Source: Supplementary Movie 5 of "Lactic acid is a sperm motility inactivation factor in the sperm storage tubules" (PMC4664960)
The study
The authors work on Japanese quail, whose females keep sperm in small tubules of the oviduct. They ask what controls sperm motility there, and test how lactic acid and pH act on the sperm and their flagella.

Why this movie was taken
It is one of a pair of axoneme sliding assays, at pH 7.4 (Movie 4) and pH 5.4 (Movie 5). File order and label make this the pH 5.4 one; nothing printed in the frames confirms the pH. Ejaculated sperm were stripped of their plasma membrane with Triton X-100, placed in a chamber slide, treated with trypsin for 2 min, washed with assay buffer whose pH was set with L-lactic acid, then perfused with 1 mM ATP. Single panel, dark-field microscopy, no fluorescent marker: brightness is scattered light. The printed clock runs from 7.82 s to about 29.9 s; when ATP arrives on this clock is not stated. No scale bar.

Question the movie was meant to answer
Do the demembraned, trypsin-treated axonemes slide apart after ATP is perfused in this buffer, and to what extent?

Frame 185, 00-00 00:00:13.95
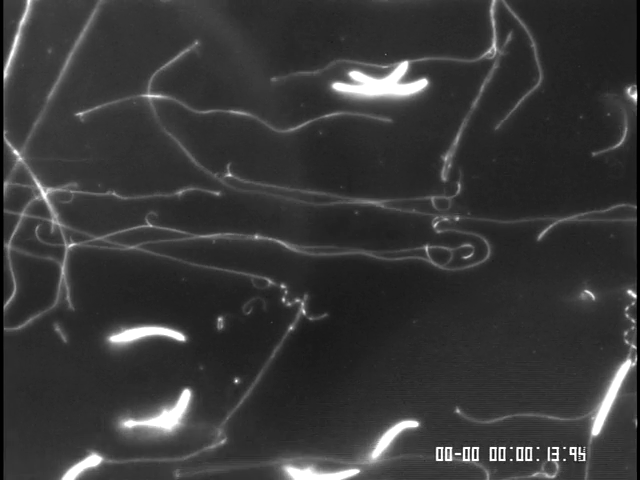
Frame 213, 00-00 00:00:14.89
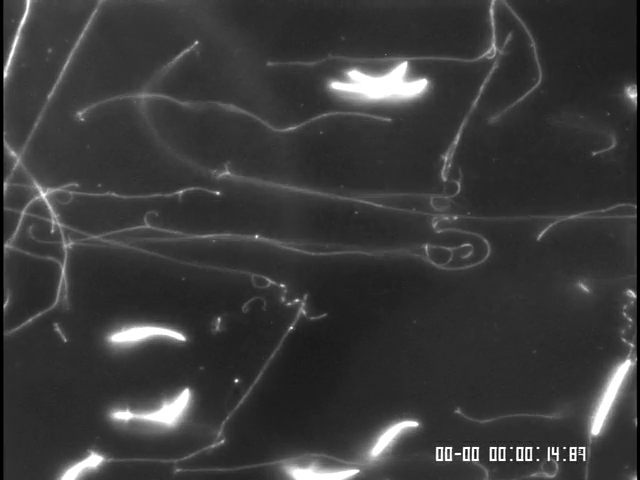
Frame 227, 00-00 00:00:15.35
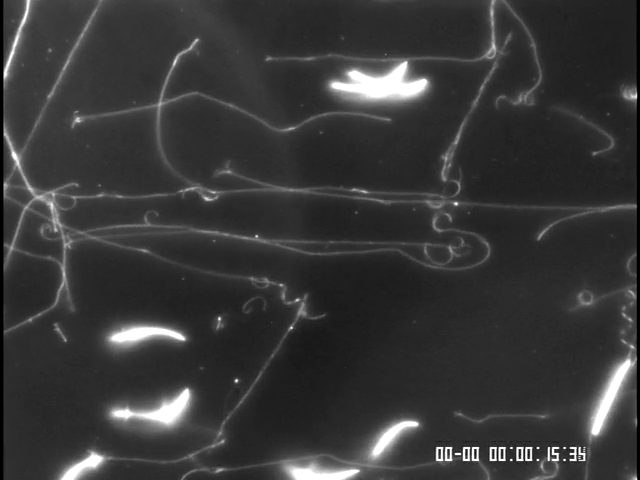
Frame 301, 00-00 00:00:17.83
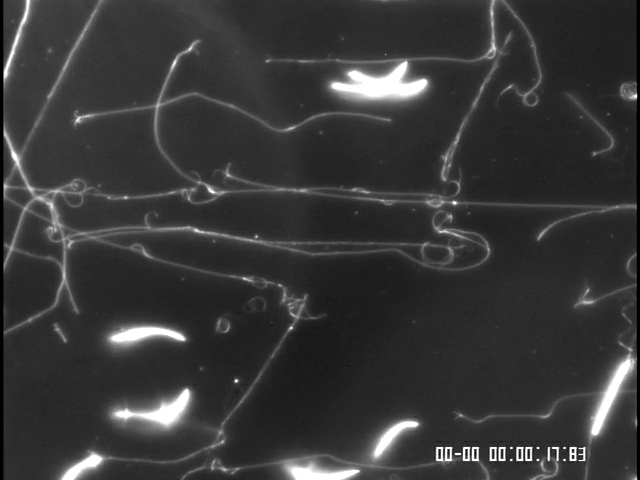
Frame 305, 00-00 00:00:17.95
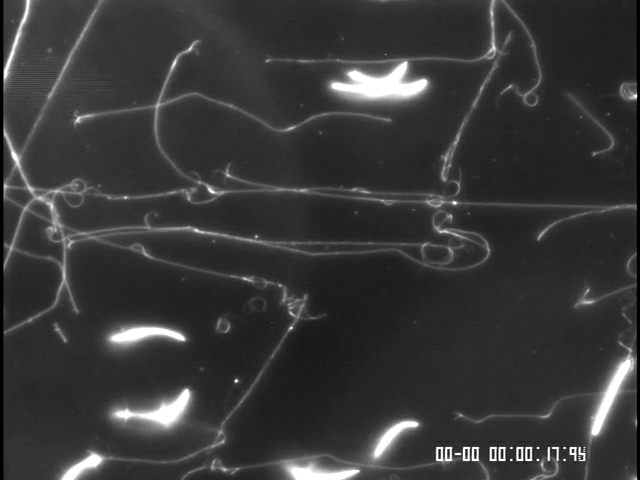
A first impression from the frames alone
A short bright segment moves along an intact axoneme in stop-and-go steps at presumed pH 5.4. Seen: a short bright dash appears on the thread at about 15.6 s. It lies beyond the speck in frame 247, is nearer in frame 266, and has merged at or past the speck by frame 285. The close-range notes record slowing, a pause near 16.15-16.35 s, then a restart, covering about three quarters of a head length in about 1.8 s while nearby specks were still. Inference: a doublet fragment or slack fold carried by dynein. If so, dynein can still move cargo in the acid buffer, at least briefly, and stalls before stopping. That would mean incomplete or delayed inhibition rather than dead motors. The host thread does not shorten or fray, so this differs from ordinary telescoping.

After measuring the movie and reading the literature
One bright filament slides briefly despite acid buffer
In one sperm-tail sliding film labelled pH 5.4, a single bright dash, perhaps a curled strand of microtubules seen from the side, slides along a thread with one pause, which fits the weak remaining sliding (about 10%) that the authors already plot.

The test that would settle the cause cannot be run: there is no film without ATP or with vanadate, no label, and no printed pH. What follows is one event in one film.

Sperm tails move because dynein slides neighbouring microtubule doublets. With the membrane and some links removed, ATP makes doublets slide out of the axoneme. The authors argue that acid quiets quail sperm by weakening dynein, and Movie 5 is their pH 5.4 assay.

The observation holds. A bright dash appears on a straight thread at frame 233-235 and is 17-20 px long while unobstructed. It moves left at up to 68 px/s, halts at 16.15-16.29 s, restarts, and travels about 25 px more; a fixed speck nearby has an SD of 0.4 px. It does not stop at the bright speck. It passes it and adds signal, arc-like by eye, inside the ring at the hooked strand.

My best reading is a curled doublet or bundle seen edge-on. Movie 4, at pH 7.4, shows one open curl riding along a thread and turns opening into rings, though no exact dash on four threads. The match is not tight. Only one of five ring fits comes near the dash length, and the ring gains less light than the dash carried. A straight fragment or a travelling fold remain possible.

Flow does not explain the restart: the threads are still, and a loose fragment drifts 1.4 px the other way. Flow may have helped before frame 247.

The first reader contrasted this with ordinary telescoping. I would not. At least three other sites in the same field split, shift or uncoil within the same seconds, so the dash belongs to a short burst of activity. The burst then fades, while Movie 4 stays active longer by a crude pixel count. The host thread is not shown to be intact; it does not dim behind the dash, and that is inconclusive. One pause does not show an acid stall, because a snag or uneven digestion would look the same.

Incomplete inhibition is already in the paper: 'little' sliding, about 10% in Fig. 4i and residual ATPase in Fig. 4h. Extruded doublet loops that stop, and sometimes move again, are known in bull sperm (PMC4749303). What is left as new is the time course of one filament. I rate it a new case of a known kind, of low interest. A useful next step is to measure sliding speed and pauses per axoneme at each pH, with and without ATP.

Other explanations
1. A straight fragment or debris carried along, not curled: about 20%. For: fixed length, no dimming in the wake. Against: arc-like look on arrival, and brighter than the whole host thread.
2. A slack fold or twist travelling along the thread as it relaxes: about 10%. For: it appears as the thread stops swinging and grows brighter over frames 233-241; no wake. Against: thread y is constant in frames 247-301, and it restarts with no thread displacement.
3. Perfusion flow as sole cause: about 3%. It may help before frame 247; it does not fit the restart.
4. A moving crossing of two threads: about 3%. Against: no second thread seen in frames 239-267.
5. Video artefact, noise or other: about 2%.
Across these readings, brief incomplete buffer exchange (local pH above 5.4) cannot be excluded.

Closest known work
Nearest: PMC4749303 (opened, passages). Demembranated bull sperm extrude doublet fibres; over 90% stop and form loops, under 10% retract, and some oscillate. Same: extruded fibres, loops, sliding that stops and resumes. Differs: bull, pH 7.9, loops at the midpiece, retraction rather than one-way travel.
PMC4664960 (source, opened): same assay; already reports residual sliding and ATPase at about pH 5.4.
PMC10310797 (opened, passages): sea urchin axonemal dynein gives fluctuating, sometimes oscillating force. Differs: optical trap, pH 8.0.
PMC6249098: seen in search lists only, not opened.
Left as new: only the time course of one moving element in quail in a film labelled pH 5.4. Nine searches found no match, which is weak evidence of absence.

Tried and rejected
Flow by the detached fragment and thread positions: rejected for the restart. Wake dimming: none, inconclusive, no positive control. Kymographs of four other threads in each movie: no second slow dash in Movie 5, but a faster bright front at y 255-285; no dash in Movie 4. Hough ring fit failed; the percentile circle fit matched in 1 of 5 rings. Threshold tracking of the Movie 4 curl failed (it followed the knot), so its speed is by eye. Changed-pixel counts: Movie 5 falls 4028, 1537, 833, 652, 291 over frames 241-321; Movie 4 is 12760 at frame 321 and about 1700 at 661. Those counts mix swinging with sliding, and frames 441-461 in Movie 5 are flashes.

